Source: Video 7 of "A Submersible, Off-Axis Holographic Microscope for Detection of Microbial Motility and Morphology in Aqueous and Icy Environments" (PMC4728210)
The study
The authors build a portable digital holographic microscope and use it to image unlabelled microorganisms in sea-ice brine, ice and seawater collected near Nuuk, Greenland, testing whether movement can serve as a sign of life and how temperature and nutrients affect it.

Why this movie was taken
It is one of the laboratory warming and feeding conditions. Natural seawater was kept overnight at +4°C with half-strength Marine Broth 2216, a rich medium, and then recorded in a thin fluid-filled chamber. There is no stain or fluorescent marker; contrast comes from 405 nm laser light. Images are reconstructed from holograms, as a rule at one focal plane, so objects at other depths look blurred or ringed. Stripes and speckle can be optical noise. Single grey panel; whether it shows amplitude or phase is not stated. No clock or scale bar; the camera records up to 15 frames per second, but this movie's frame interval is not given.

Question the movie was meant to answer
Which objects, if any, move in the treated seawater, and does any movement differ from passive drift or Brownian motion?

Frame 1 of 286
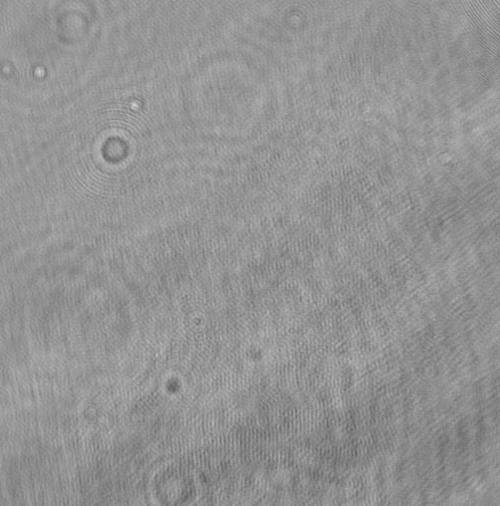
The system is a cold Arctic seawater community, probably dominated by bacteria about a micrometre across, with some larger algae or protists, suspended among mineral grains and detritus. In other marine bacteria, ion flow through the membrane, often sodium, turns rotary motors that spin flagella and drive the cell forward; reversals and flicks reorient it toward nutrients. In other work on Greenland seawater, overnight incubation at +4°C with marine broth or serine gave large numbers of small swimmers, and run-reverse patterns suggested single polar flagella [PMC11902266]. The treatment here combines mild warming with rich food, so it cannot separate the two, and +4°C still slows metabolism and thickens the water. A swimmer should hold a direction over many body lengths and move independently of its neighbours; Brownian particles jitter, and drifting ones move together.

At the start, the suspension is sparse. A handful of compact bright or dark bodies, small enough to be single cells or grains, lie at different depths, several surrounded by defocus rings, so ring size does not give body size. The enlarged region shows no distinct cell against the optical stripes. No dense bloom is evident, although small, weakly scattering bacteria could be missed. A single frame cannot tell living cells from debris, or swimmers from drifters.

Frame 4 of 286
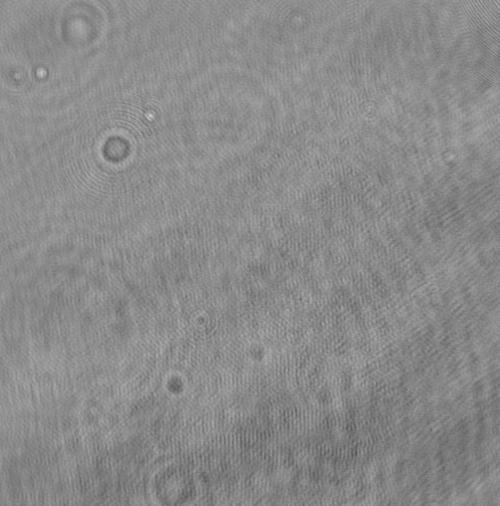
Four bodies are moving differently from the rest of the suspension, making them the first candidate swimmers. Most objects, including the large ringed one, creep the same short way in the same direction, as expected for slow fluid drift. The small bright body beside that large one travels many times farther, about twice its own visible width, and obliquely. A compact body at the field's edge and a blurred ring near the top also outrun the drift on similar oblique courses. A broader, much fainter ring, from a body far out of focus, moves nearly as far as the bright one but almost straight across the drift.

The small bright body and another bright speck both look near focus, yet the speck barely moves. Their similar focus makes a difference in flow speed between depths less likely, though not excluded. The broad ring's crossing course is hard to match to the common drift, but sinking or another current at its depth could produce it. If these bodies are bacteria, flagellar rotation could provide the thrust. The other three head roughly along the drift, so uneven flow remains possible for them. A reversal, turn or move against the drift would be stronger evidence.

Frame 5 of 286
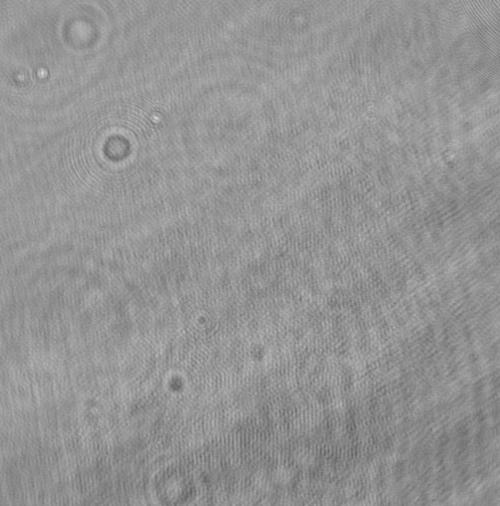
The same bodies keep outrunning the drift, which makes self-propulsion more plausible. The small bright body beside the large ringed one moves farther away in its earlier oblique direction, by roughly half its visible width, while the large body barely shifts. The compact edge body also advances, closing on a bright speck that moves much less. The blurred upper ring keeps an oblique course, and the broad faint ring again moves almost straight across the drift, about as far as the bright body does.

Brownian jitter would tend to scramble direction from step to step, so these sustained headings argue against it, though the tracks are short. The bright body and the broad ring now hold clearly different courses at similar pace, which one shared current would not give. If these are bacteria, their flagellar motors are probably working despite the cold. Flow that differs with depth, or sinking if gravity acts across the view, could still contribute; no reversal or sharp turn is visible. The other bodies mostly creep together, so any swimming is confined to a few.

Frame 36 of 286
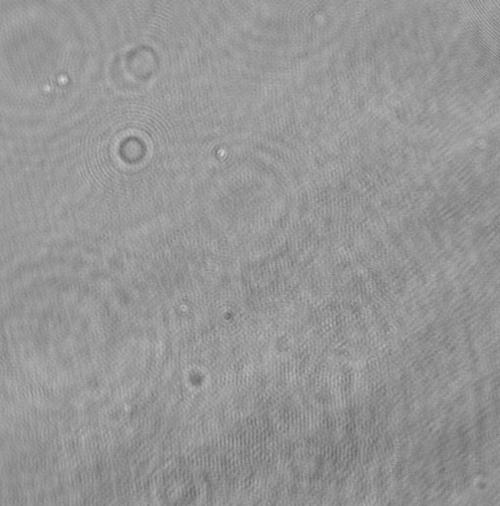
At least one body is now very likely swimming under its own power. The small bright body leaves the large ringed one on a straight oblique run, swings about 70 degrees within a few frames near frame 17, runs almost across the drift, then at frame 27 reverses by about 160 degrees and heads away on another straight run. The large body and most others simply keep creeping. Steady flow, sinking or Brownian jitter would not readily produce straight runs joined by such abrupt turns. If this is a bacterium, the near-reversal is probably a motor switch and the smaller turn a flick; a small flagellate remains possible.

The broad faint ring also behaves like a swimmer: it runs across the drift until about frame 25, then doubles back. A dimmer ring beside the upper one runs out across the drift and returns near frame 30. A bright speck comes into focus, passes the larger dark body and moves steadily across the drift to the small dark body. The edge body, by contrast, slows after about frame 8 to its neighbour's pace, weakening its case. The upper ring curves gently toward the drift direction, which faster flow at another depth could explain. Without an unfed comparison here, feeding cannot be credited.

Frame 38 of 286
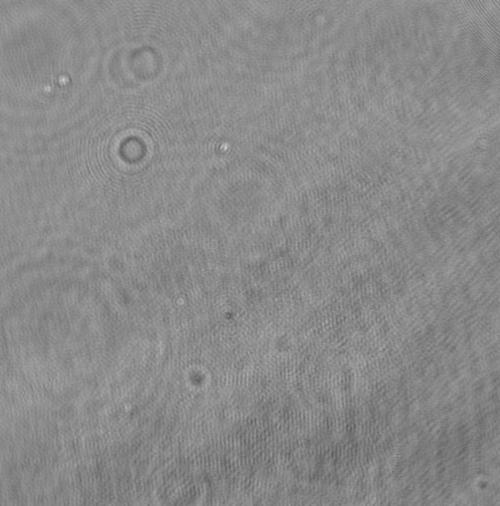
Two bodies now appear to be swimming at once, which strengthens the case for the second. The small bright body continues its return leg after the reversal, covering about half its visible width while the large ringed body hardly shifts. Because it keeps to this new heading, the turn looks like the start of a new directed run rather than a brief jolt. If it is a bacterium, its flagellar motor is probably still turning in the switched direction.

The bright speck travels about as far, moving away from the small dark body, mostly across the drift and slightly against it. The dark body only creeps with the drift, so local flow is an unlikely cause, although the two may lie at different depths. The swimmers' headings diverge by roughly 45 degrees, which favours independent propulsion over a shared current. The speck has not visibly turned, so buoyant rise remains possible. The blurred upper body again outruns the drift but now moves along it, so it remains a weak candidate.

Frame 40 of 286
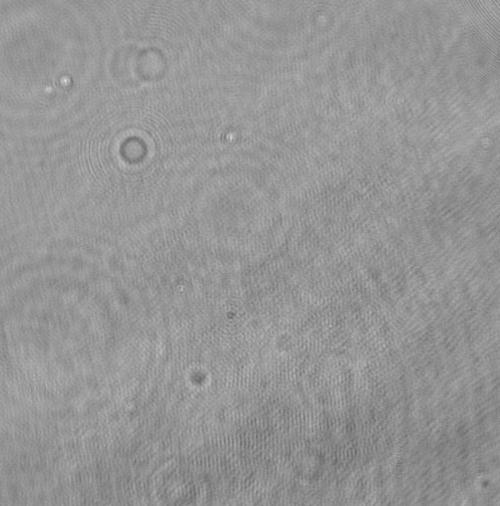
Two in-focus bodies keep making directed runs through a nearly still suspension, the pattern expected if flagella are supplying steady thrust. The small bright body extends its run after the reversal by about its own visible width, with similar steps and no pause, while the large ringed body scarcely moves. If it is a bacterium, its motor has probably not switched again.

The speck travels at a comparable pace, now almost straight across the drift, and pulls away from the small dark body, which only creeps along. The two mobile bodies' headings now differ by only about 30 degrees, so their divergence is weaker evidence of independence than before. A rising layer or buoyancy could still carry the speck, which has not turned; the bright body's earlier reversal remains the stronger sign of swimming. The broad faint ring has turned again and now moves obliquely against the drift, opposite to both of them across the chamber, so no single current carries all three. The blurred upper body again outruns the drift roughly along its direction, so faster flow at another depth remains sufficient to explain it.

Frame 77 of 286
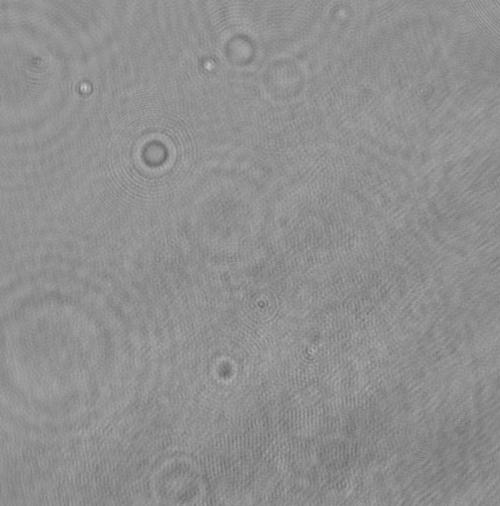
The bright body's case for swimming grows much stronger, because its turns now follow a pattern. It runs straight until frame 50, swings about 85 degrees within a step or two, runs straight against the drift until frame 71, then reverses almost exactly, by about 173 degrees. With the earlier turns, a sharp sideways turn and a reversal have alternated twice. In Vibrio alginolyticus, which has a single polar flagellum, a switch to backward swimming gives a turn near 180 degrees, and the switch back bends the hook and flicks the cell by about 90 degrees on average [PMC4640873]. This body probably swims in that run-reverse-flick way.

The fainter speck does the same: it reverses at frame 44, turns about 80 degrees near 58, then runs along the drift far faster than its neighbours, which buoyant rise cannot explain. The edge body leaves its partner from about frame 46 to 72, against and across the drift while defocusing, then starts back, so its case revives. The broad faint ring shuttles back and forth several times, and a second ring beside the upper one turns back near 73. The upper ring alone keeps a smooth, curved glide. Several swimmers are therefore probably active at +4°C, still a minority.

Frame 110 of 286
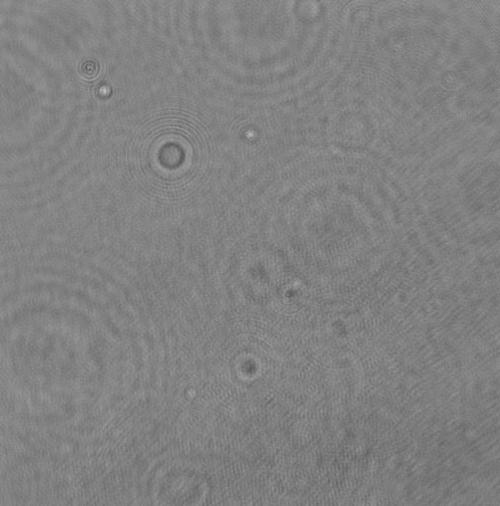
The fainter speck now gives much stronger evidence of swimming. It runs along the drift until about frame 87, reverses by about 170 degrees and travels obliquely against it, passing a blurred dark body and ending beside the small dark ringed one, bending toward the cross-drift direction on the way. Both dark bodies simply creep along with the flow. If it is a bacterium, motor reversal probably caused the turn. Its arrival beside the ringed body shows neither attachment nor chemotaxis, since the two may lie at different depths.

The bright body repeats its cycle: it runs obliquely along the drift until frame 95, turns sharply by about 110 degrees, runs against the drift, then at frame 106 reverses almost exactly. Three pairs of sharp turn and reversal now favour a single polar flagellum with a flick. The second ring turns near 81 and then runs almost parallel with the bright body; its own turns argue against shared flow. The broad faint ring turns twice near 84 to 89, then runs along the drift several times faster than the large ringed body. The defocused member of the edge pair returns toward its partner, outpacing the drift, then slows, so swimming is likely though flow is not excluded. The upper ring nearly leaves the field on its smooth curve.

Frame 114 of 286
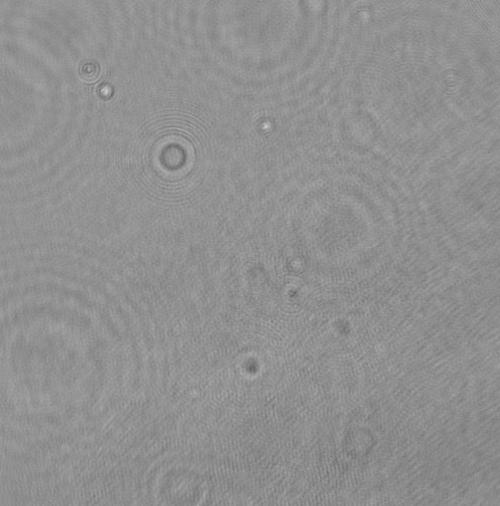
Both leading swimmers hold their runs in different directions, so at least two cells probably have working propulsion at once. The faint speck beside the small dark ringed body does not stop there: it moves almost straight across the drift, well clear of that body, which barely shifts. It therefore made a pass rather than attaching, and its growing ring suggests it is also climbing or sinking through the fluid. The bright body, after its latest turn, runs obliquely along the drift and covers several times the distance of the large ringed body. If these are bacteria, neither motor appears to have reversed during these short runs.

The defocused member of the edge pair has almost stopped, while its partner creeps onward with the drift, so its motility remains unsettled. Near the upper edge, a faint ring sharpens into a bright speck with little sideways travel. That probably reflects movement in depth, but settling could do this as well as swimming.

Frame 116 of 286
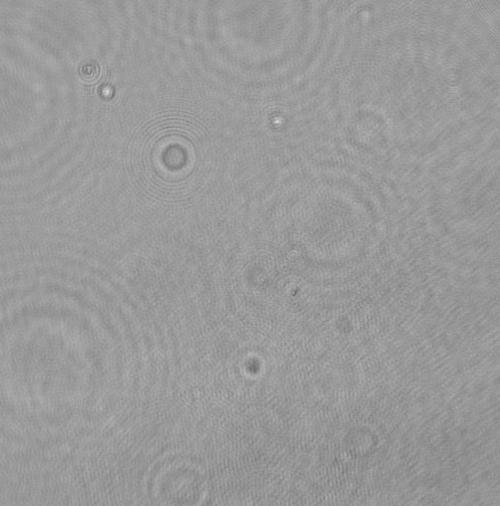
Both leading swimmers continue their runs, so propulsion appears steady and neither shows a new reversal. The bright body takes two similar steps obliquely along the drift, covering roughly its own visible width, while the large ringed body barely creeps. The second ringed body, ahead of it, also outruns the drift in a similar direction, but since that body has turned on its own before, this leg need not mean shared flow; the bright body's earlier reversals remain the stronger evidence that it swims.

The faint speck moves away from the small dark ringed body, almost straight across the drift and slightly against it, while that body creeps the other way. This fits continued flagellar thrust. The speck also fades, probably because it is leaving the focal plane, though interference from overlapping rings could weaken it too. The broad faint ring, which had been running along the drift, has turned and now moves back against it, as a swimmer's reversal would.

The upper-edge speck blurs again with almost no sideways travel, consistent with passing through focus but not diagnostic of swimming. The defocused edge-pair member remains nearly still.

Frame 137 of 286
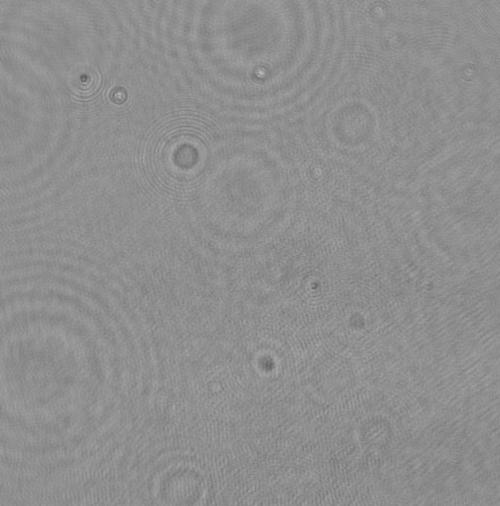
At least four bodies now make runs or turns that drift does not readily explain. The bright body ends its oblique run at frame 118 with an abrupt turn of about 90 degrees, runs across and slightly against the drift, then slows after about frame 127. This is the sharp turn that its pattern predicts after the last reversal, so a motor switch followed by a flick is the likely cause; the slowing could mean weaker thrust or a path tilted into depth. The faint speck keeps a nearly straight cross-drift run throughout, so its propulsion appears persistent.

The second ringed body, ahead of the bright one, moves along the drift until about frame 127, doubles back for some eight frames, then stops retreating, while focused particles keep creeping forward. This is not the smooth upper glider, which has left, and its repeated reversals are best explained by swimming.

The broad faint ring travels far against the drift on a gently bending path. As it had been running the other way shortly before, a fixed return current at its depth does not explain it. The defocused edge-pair member holds back while its partner drifts on, and darkens near the end, so depth change, weak swimming or surface contact remain open.

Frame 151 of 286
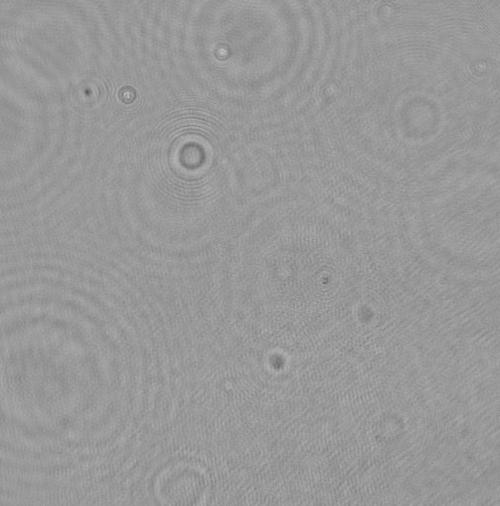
The two leading swimmers continue directed runs, and the bright body regains speed without reversing, so its earlier slowing was not a loss of motility. It creeps obliquely against the drift until about frame 142, then moves faster and bends more directly upstream. If it is a bacterium, stronger flagellar thrust could explain this, or a path tilted in depth that levels out. The faint speck runs almost straight across the drift, covering many times the distance of nearby focused bodies; its persistence again argues against Brownian motion.

The second ringed body passes the speck's track, moving along the drift about eight times farther than the large ringed one, while the broad, faint ring moves a similar distance against it. Opposing flows at two depths could produce these runs alone, but each body has already reversed, so both are more likely swimming. The dark member of the edge pair now edges across the drift while its partner simply drifts. It had earlier crossed the other way, so settling in one direction does not account for both movements; weak swimming becomes more likely than surface attachment.

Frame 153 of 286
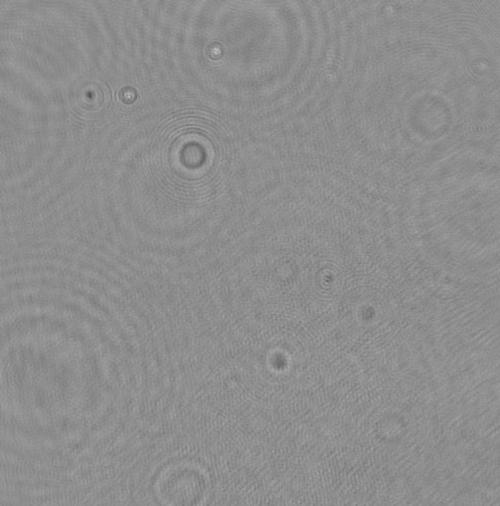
The two leading swimmers keep working against or across the flow, with no new turn, so their propulsion looks sustained. The bright body now heads almost directly upstream in two similar steps, covering about half its visible width while the large ringed body creeps slightly the other way. The faint speck moves somewhat farther, straight across the drift. If both are bacteria, their flagellar motors are probably holding one rotation direction, and the two cells' nearly perpendicular headings argue against a single shared current.

The dark member of the edge pair now slips obliquely across the drift about three times as far as its partner, and its surrounding rings become clearer. That further weakens firm surface attachment and fits weak swimming, though local flow remains possible. The second ringed body moves steadily along the drift and the broad faint one against it, both holding their latest runs. The dark focused bodies only creep along, so clear motility remains limited to a minority.

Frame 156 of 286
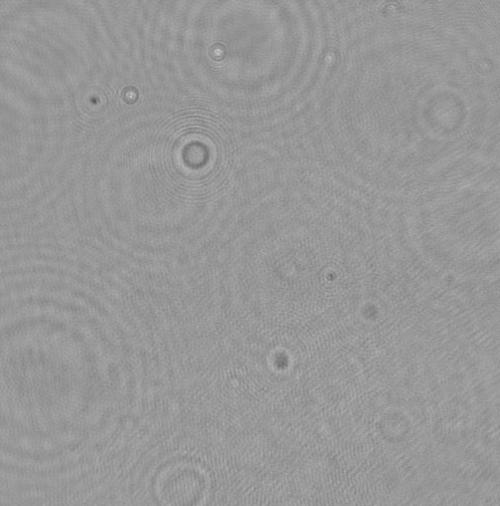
One leading swimmer keeps its run, while the other has just reversed. The faint speck keeps its nearly straight course across the drift, travelling more than ten times as far as the large ringed body creeps. It sharpens into a bright core with a dark ring, so it is probably also changing depth; if it is a bacterium, its flagella are still giving continuous thrust.

The bright body ends its upstream run at about frame 154 and steps back along its own path. Its net displacement over these frames is small, but its last step is several times the drift, so this is more likely a reversal than a pause in which it is carried along. A reversal after its last sharp turn continues the alternation, as expected if the motor has switched and the flagellum now pulls the cell backward.

The dark edge-pair member slips obliquely across the drift about three times as far as its partner and becomes more compact. Its independent movement argues further against surface attachment. The second ringed body runs on along the drift and the broad one against it, with no new turn.

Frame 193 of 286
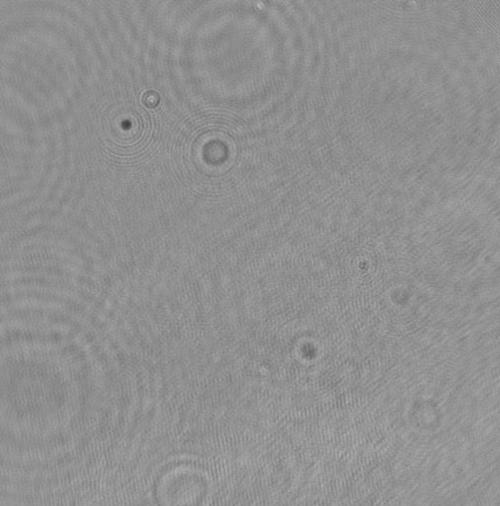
The bright body completes another cycle of reversal and sharp turn. It runs along the drift about five times faster than the large ringed body creeps, then at frame 179 turns abruptly by about 115 degrees, accelerates across the flow and slightly upstream, and nearly leaves the field. Reversals and sharp turns have now alternated through nine turns, with one gentler bend between them, which strongly suggests a bacterium with one polar flagellum that flicks when it resumes forward swimming. The faint speck continues straight across the drift and exits near frame 165, so its loss is departure, not stopping.

The dark edge-pair member crosses the drift until about 174, then falls to roughly drift speed while enlarging and darkening. This weakens steady settling across the view and leaves weak swimming that stopped or tilted into depth as the better guess. The broad, faint ring travels upstream on a bending path until about frame 190, then turns back, and is still in view, so it very probably swims. The second ringed body leaves the field along the drift near frame 174 without a further turn, but its earlier reversals mark it as a swimmer too.

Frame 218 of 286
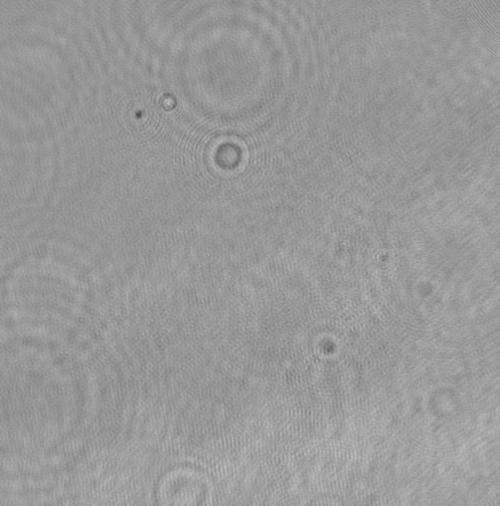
Active movement continues in two defocused or weak movers after both leading swimmers have gone: the faint speck earlier, and the bright body through the upper edge at about frame 195. Their absence shows departure, not loss of motility. The broad, faint ring first runs back along the drift until about frame 205, then reverses and heads away against and across it, several times faster than the large ringed body. Two opposite runs over nearly the same ground are hard to explain by flow and fit a swimmer.

The dark edge-pair member crosses the drift in the opposite direction to its previous crossing, fastest between about frames 200 and 206, then from about 210 mainly follows its partner's heading. It also shrinks to a compact core, probably as it changes depth. Crossing both ways argues against simple settling and favours intermittent, weak swimming, though local flow remains possible. If it is a bacterium, brief bouts of flagellar thrust could explain this, but no flagella are resolved.

The remaining dark and ringed bodies mostly creep the same general way without reversing. Their speeds differ up to about twofold, so the background flow is uneven and modest differences in speed alone are poor evidence of swimming.

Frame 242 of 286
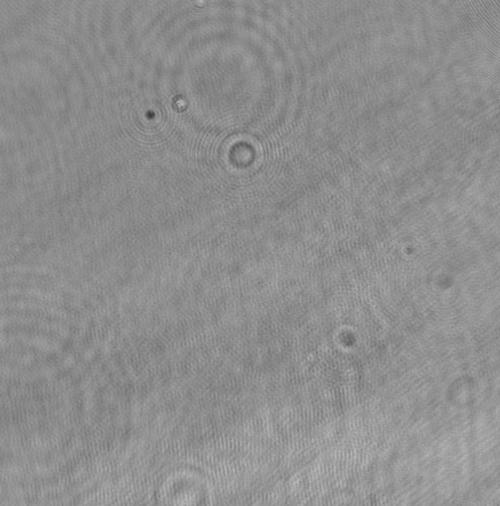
A new fast mover appears at the upper edge, while nearly everything else is carried passively. From about frame 227 a bright speck, partly cut off by the field edge, runs against the drift about seven times faster than the edge pair drifts, then at about frame 240 reverses and starts back along the drift. A reversal between two straight runs is what a motor switch would give, so it is probably a swimming cell. It emerges close to where the bright swimmer left some thirty frames earlier and could be that body returning, but the gap breaks its identity.

The dark edge-pair member now behaves like the drifters: it keeps pace with its partner at almost constant spacing, with only a tiny sideways wobble. If its earlier crossings were swimming, propulsion has paused or become too weak to see. The remaining compact bodies move steadily in one general direction, and those farther from the edge pair travel up to about twice as far and slant more across the chamber, a smooth pattern that fits uneven flow. The broad, faint ring merges with the fringes of a much larger one and can no longer be followed reliably.

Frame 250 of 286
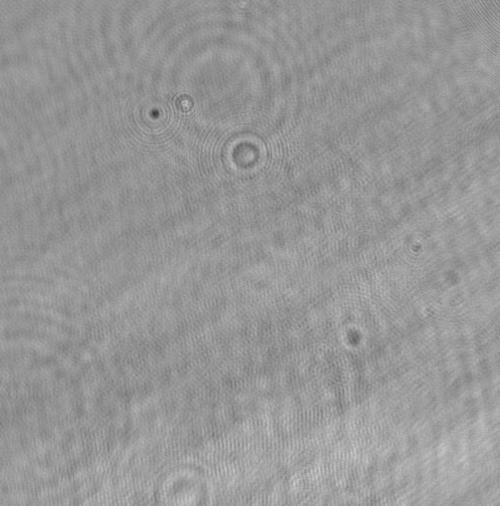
The speck at the upper edge keeps swimming away from its recent reversal. It glides along the drift in similar steps and travels roughly nine times as far as the edge pair. Such steady, directed travel is unlike Brownian jitter, and because the same body had just been running the opposite way along the same edge, a faster layer of fluid does not readily explain it. If it is a bacterium, its flagellum is probably giving continuous thrust in the switched direction, without a further reversal. It could be the bright swimmer returning, since that body left near here, but the gap breaks its identity.

The dark edge-pair member still keeps pace with its partner, giving no sign of renewed propulsion. The other compact bodies also only drift, some faster than others, while a faint defocused ring fades almost from view, possibly by changing depth.

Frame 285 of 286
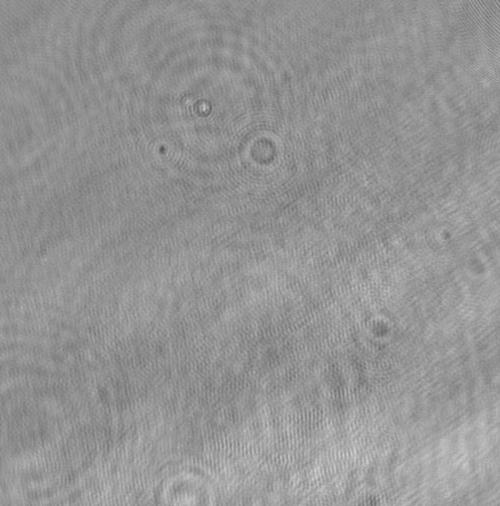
The returning speck completes the same kind of cycle as the earlier bright swimmer. After its reversal and run along the drift, it turns abruptly by about 120 degrees near frame 252, crosses the flow, speeds up after about frame 262, then bends gradually upstream and passes the bright member of the edge pair, travelling about seven times as far as the large ringed body. A reversal followed by a sharp turn fits a bacterium with one polar flagellum that flicks, and the later bend fits continued thrust with slow steering. It fades into a small ring, probably leaving focus, and its close pass does not show contact. It may be the original bright swimmer, and the shared turning pattern supports that, but the gap still breaks its identity.

The dark edge-pair member resumes crossing the drift from about frame 260 and holds a steady course while its core shrinks. This is again opposite to its crossing near frame 200, while its partner simply drifts, so intermittent weak swimming is more likely than settling, though local flow remains possible. The other compact bodies mostly drift at uneven speeds. Motility at +4°C is therefore likely in a minority, but this movie alone cannot credit feeding.

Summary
The sample is a sparse, cold seawater suspension in which a few bodies swim and most are carried by slow, uneven flow. No size or frame interval is given, and some frames repeat, so times are frame numbers. The large ringed body and several dark bodies creep steadily the same way throughout, giving a drift baseline. Against it, a small bright body makes straight runs at several times the drift speed, joined by abrupt turns that alternate: sideways turns of roughly 70 to 115 degrees near frames 17, 50, 95, 118 and 179, and near-complete reversals at 27, 71, 106 and 154. It leaves by about 195. A fainter speck reverses at 44, turns about 80 degrees at 58, reverses at 87, then crosses the drift until it exits near 165. A broad, defocused ring shuttles back and forth from frame 1 to about 220, and a second ring reverses several times before leaving near 174. A speck at the upper edge runs upstream from about 227, reverses at 240 and turns sharply at 252. A dark member of the edge pair crosses the drift in bouts. In other marine bacteria with one polar flagellum, motor switching produces just such alternating reversals and flicks [PMC4640873].

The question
The movie answers it well for motion, not for cause. Nearly all bodies move, but most only drift together. The bright body swims, and so very probably do the faint speck, the broad ring, the second ring and the late speck, which may be the bright body returning: each reverses or turns in ways that steady flow, settling or Brownian jitter would not produce. The edge-pair member probably swims weakly. The smoothly curving upper ring remains unsettled, because flow can differ with depth. Species are unknown, and without untreated comparisons the movie cannot show whether feeding or warming caused the motility. Related work reports many small swimmers in Greenland seawater after overnight broth or serine at +4°C [PMC11902266], so the result fits.

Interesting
The bright body's nine main turns alternate between sideways turns and reversals, the run-reverse-flick pattern. This suggests a single polar flagellum whose hook buckles at the start of forward swimming, still switching normally at +4°C. I am confident of the turns and fairly confident of the pattern, less so of the mechanism, as no flagellum is seen. Flagellar staining, and lowering sodium or blocking a sodium motor, would test it.

After frame 87 the faint speck goes without a sharp turn until it exits, while the bright body makes five, although earlier the speck turned in the same way. The cells could differ in species or in switching rate, or this could be chance. Confidence is low with one track each. Many tracks at several temperatures would help.

The dark edge-pair member moves one way across the drift around 46 to 72, the other way around 137 to 174, back near 195 to 210 and forward again from 260, with pauses between, while its core changes size. Opposite crossings argue against settling, so it is probably swimming weakly in bouts, though local flow is possible. Reconstructing its depth and comparing killed cells and tracer beads would separate these.

